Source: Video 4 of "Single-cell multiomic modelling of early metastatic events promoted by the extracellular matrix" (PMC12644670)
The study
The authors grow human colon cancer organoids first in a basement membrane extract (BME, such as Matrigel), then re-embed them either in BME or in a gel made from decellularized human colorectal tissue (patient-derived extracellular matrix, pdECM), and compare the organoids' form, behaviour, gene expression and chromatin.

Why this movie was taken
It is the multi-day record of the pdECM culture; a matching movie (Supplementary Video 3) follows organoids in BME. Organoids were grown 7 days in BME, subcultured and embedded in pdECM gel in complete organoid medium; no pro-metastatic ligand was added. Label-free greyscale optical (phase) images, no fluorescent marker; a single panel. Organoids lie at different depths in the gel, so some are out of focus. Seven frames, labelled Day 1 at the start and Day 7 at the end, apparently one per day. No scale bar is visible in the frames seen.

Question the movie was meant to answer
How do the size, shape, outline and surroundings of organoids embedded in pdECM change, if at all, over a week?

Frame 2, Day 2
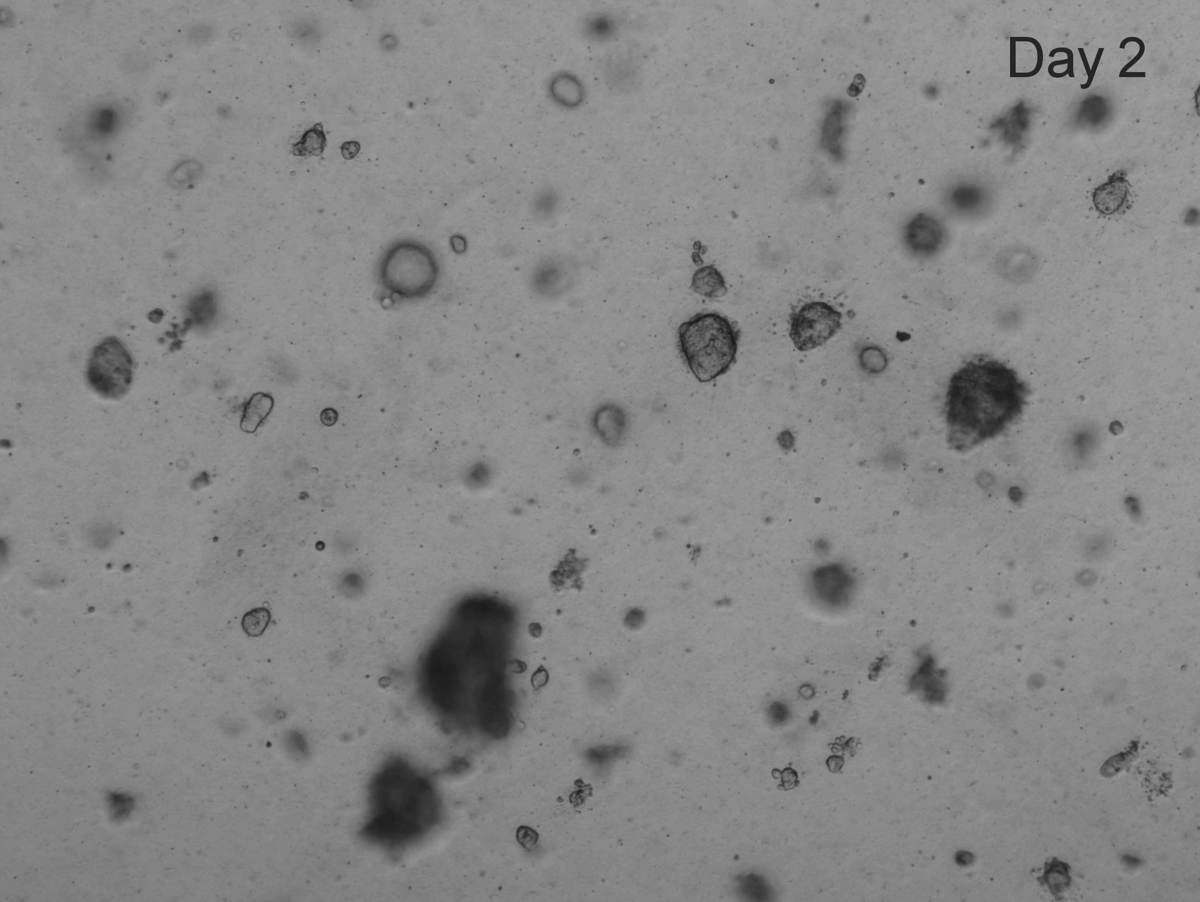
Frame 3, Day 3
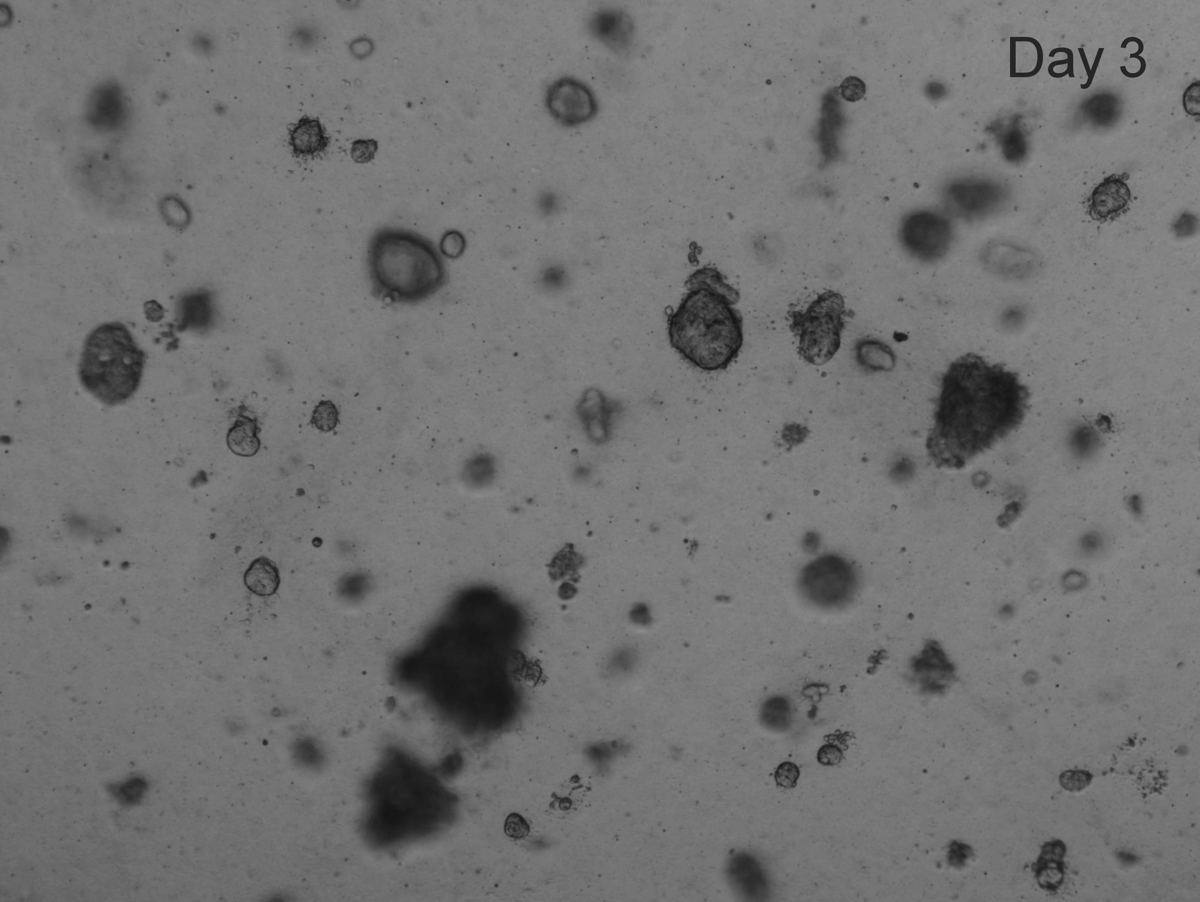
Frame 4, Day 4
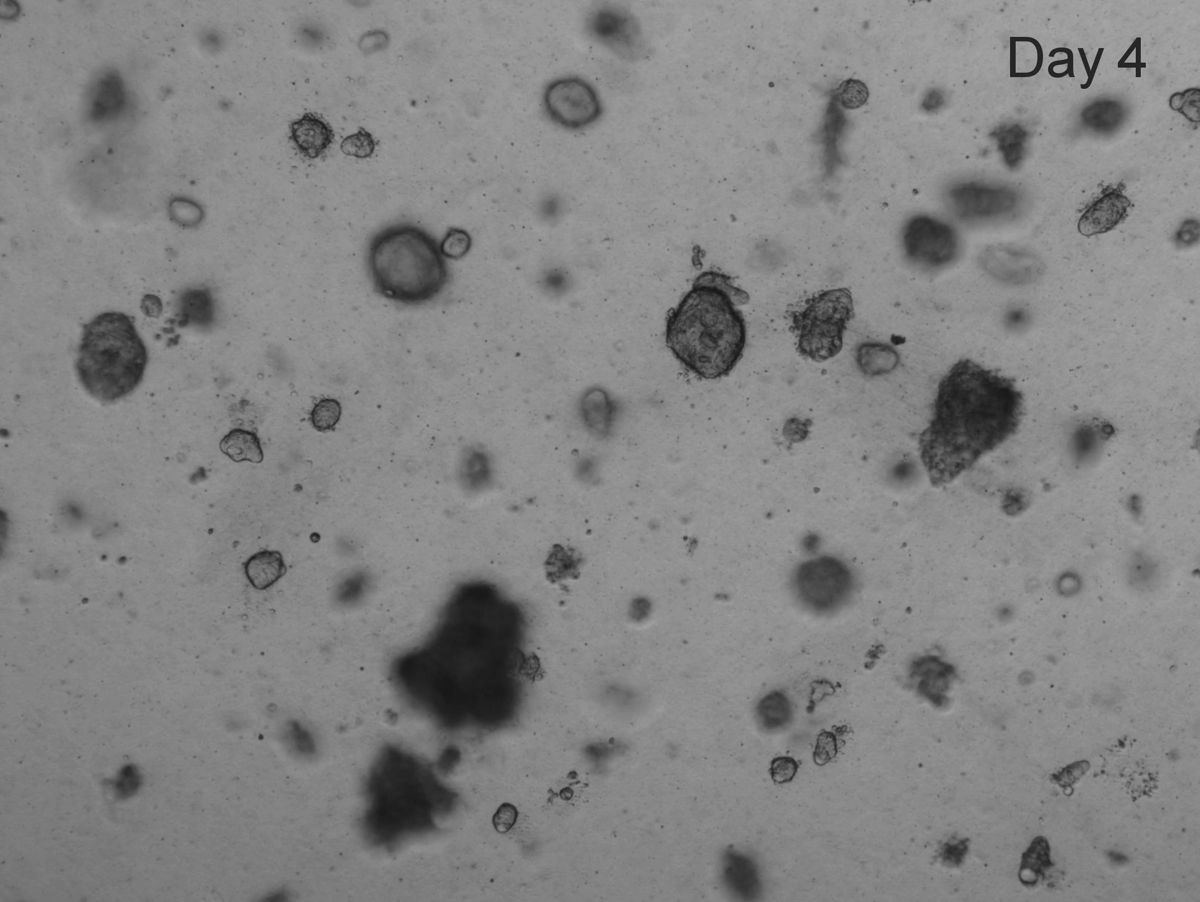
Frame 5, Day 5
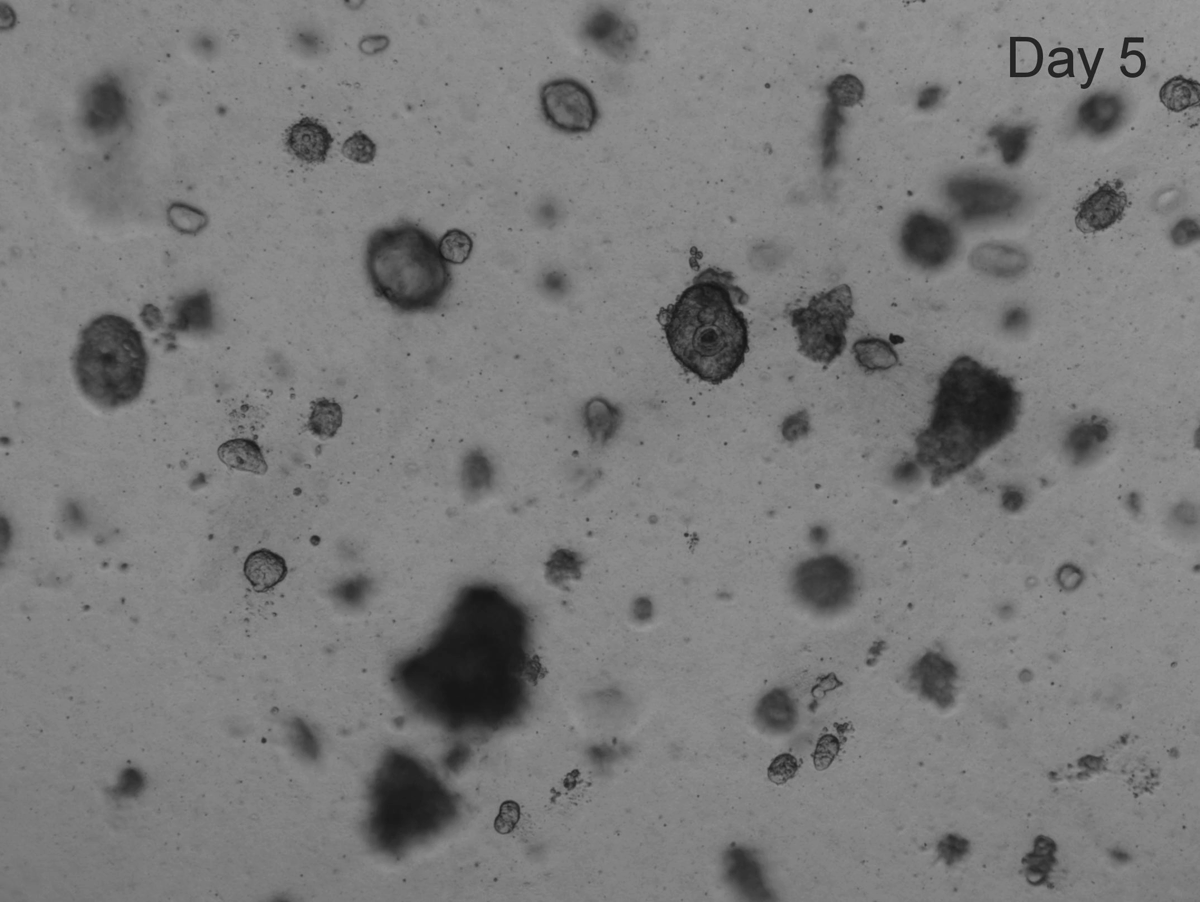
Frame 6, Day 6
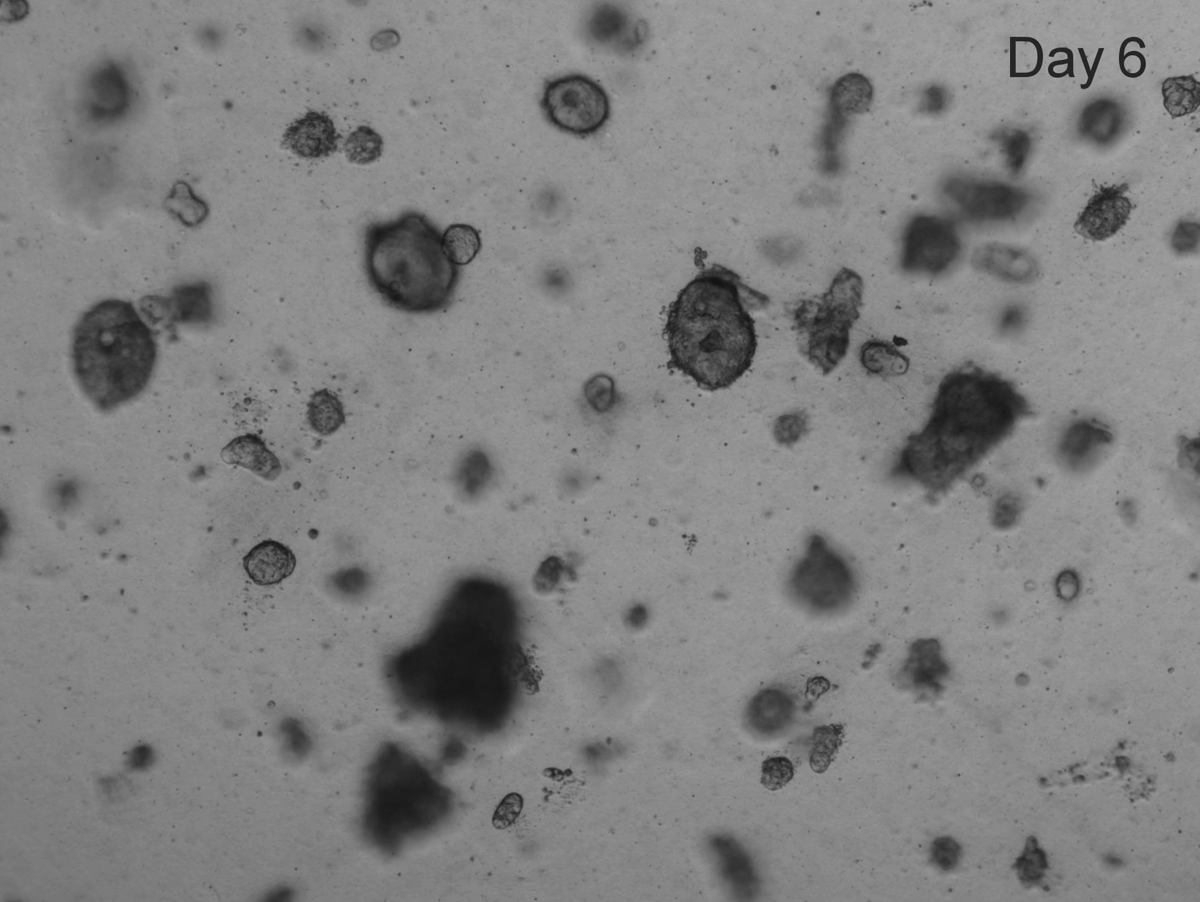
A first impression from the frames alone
A small colony spreads over a larger organoid, thins for days, then mostly disappears, leaving a wedge on one flank and a darker zone under the contact. Seen: the colony is separate on Day 2 and a curved cap on Day 3, then a thinner crescent on Days 4-5. On Day 6 it draws out a straight pointed wedge along the flank facing the ragged organoid. By Day 7 little crescent remains, the wedge persists, and the large organoid is darker where the cap lay. Inference: this resembles one epithelium wetting another, followed by partial absorption and partial displacement around the circumference. It could also be simple squeezing and death of the smaller colony by the expanding one (mechanical competition). The notes left fusion unproven and did not follow the wedge or the darker zone.

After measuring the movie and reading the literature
Growing tumour organoid overruns and flattens small neighbour
In one pair of tumour colonies in a gel made from human bowel tissue, a growing organoid moved up against a tiny neighbour, which became a flattened cap and by Day 7 was no longer visible apart from one lobe at the side.

The question is what happens when a growing tumour organoid meets a tiny neighbour in gel made from human bowel tissue. The limits come first: this is one pair in seven unlabelled daily images, so depth, cell fate and mechanism cannot be tested. Of four touching or overlapping pairs inspected in this movie, only this one formed a cap.

What is seen: on Days 1 and 2 a round colony lies about 12 px above a larger organoid. By Day 3 the colony is a two-lobed cap on the larger one's upper right border, with both outlines sharp. The first reader's sequence is therefore real in outline.

Two parts change on measurement. The small colony did not simply spread over a passive partner: the large organoid's lower edge rose by about 11-13 px between Days 2 and 3 while it was growing, and nearby gel moved by only 0 to 4 px. And the Day 6 wedge is the right lobe of the cap, seen since Day 3, carried outward and becoming pointed as the flank expands.

The darker zone is real and begins by Day 5. Its Day 7 brightness, 0.269 of background, is close to the 0.235 expected if light passes through cap and organoid in turn, and the same sum roughly fits a pair that plainly overlaps. Overlap can give such darkness. Against a complete explanation by overlap, the dark area extends deeper than the last visible cap, another dark patch lies away from the contact, and other organoids also contain dark regions.

Comparisons are mixed. In Video 2 one pre-formed pair keeps a cap and a clear border for 15 hours. One BME pair and one pair here overlap while the small partner stays round, which favours true contact in the bent case. Yet a small colony in this gel also becomes lobed without touching an in-focus neighbour. The area jump at contact does not support absorption, since an organoid with no touching neighbour grew proportionally more.

In the passages searched, the paper does not discuss contact between organoids, although Fig 1d shows a colony pressed against an organoid. Collision and fusion of gut organoids is already published (PMC6514079), and labelled ovarian cancer spheroids merge or stay apart depending on their matrix coat (PMC8358442). What remains new is only the shape sequence of one pair. I judge this an ordinary case of organoid collision; contact is likely, and fusion, wetting and competition are unproven.

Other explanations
1. True fusion or absorption (about 35%, can coexist with the best explanation). For: continuous outer outline on Day 7. Against: a distinct rim between cap and organoid on Days 3-6, and a boundary that lasted 15 h in 1 pair in Video 2. Test needed: two labels. Not possible here.

2. Squeezing with death of the small colony, mechanical competition (about 10%). For: it goes from view; dark material. Against: the lobe stays pale and outlined to Day 7 (transmittance 0.68, 0.69, 0.61 on Days 4, 6, 7), and dark centres also form away from contact. Test needed: a death marker. Not possible here.

3. Active wetting by the small colony (about 15%). For: curved two-lobed shape within one day. Against: the large organoid did much of the moving, and a small pdECM colony becomes lobed without an in-focus neighbour touching it (frames 3-5). Test needed: images closer than daily.

4. Overlap at different depths without contact (about 20%). For: the upper-left pair and the BME pair overlap in projection with no bending. Against: those 2 partners stay round, whereas this one bends to the border. Test needed: z-stack.

5. Wedge as gel fold or debris (about 5%). Against: continuous with the cap lobe and rounded on Days 3-5.

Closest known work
Nearest: PMC6514079 (passages opened): chicken intestinal organoids in Matrigel migrate, collide by movement or growth and fuse; ROCK inhibition prevents fusion. Same: an organoid moves or grows into a neighbour. Differs: normal embryonic gut, Matrigel, 30-min imaging; no cap, leftover lobe or dark zone in the passages read. Left as new: only the shape sequence in one human tumour pair in pdECM; fusion itself is not shown here.

PMC8358442 (passages opened): labelled ovarian cancer spheroids coalesce when immature but not once matrix-coated. Same question, merge or stay separate. Differs: suspension culture, ovarian.

PMC3972096 (passage opened): forces through collagen let mammary structures merge over time. Differs: mammary duct networks.

PMC7387529 (spheroid fusion) and PMC8278394 (elimination of wild-type gut cells in organoids): seen only as search abstracts, not opened.

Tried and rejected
Stage drift as the cause of approach: whole-frame shifts at most about 3 px, near specks at most 5 px vertically per day. Gel contraction as the cause: affine fits give 0-1.5% vertical convergence per day across the field, too small to close the gap and not shown to be local; it may contribute. Steady approach before contact: not found, the gap is 13 then 12 px on Days 1-2. Automatic cap area: failed. Areas for the upper-left and left organoids in a check: merged with neighbours or not found, unused. Growth jump as proof of absorption: went against it; joint area rises 4332 to 6123 px on Days 2-3 (1.4-fold) while an organoid with no touching neighbour ('top') rises 1025 to 2198 px (2.1-fold), though focus also changed there. Matrix specificity: went against it (see counts).

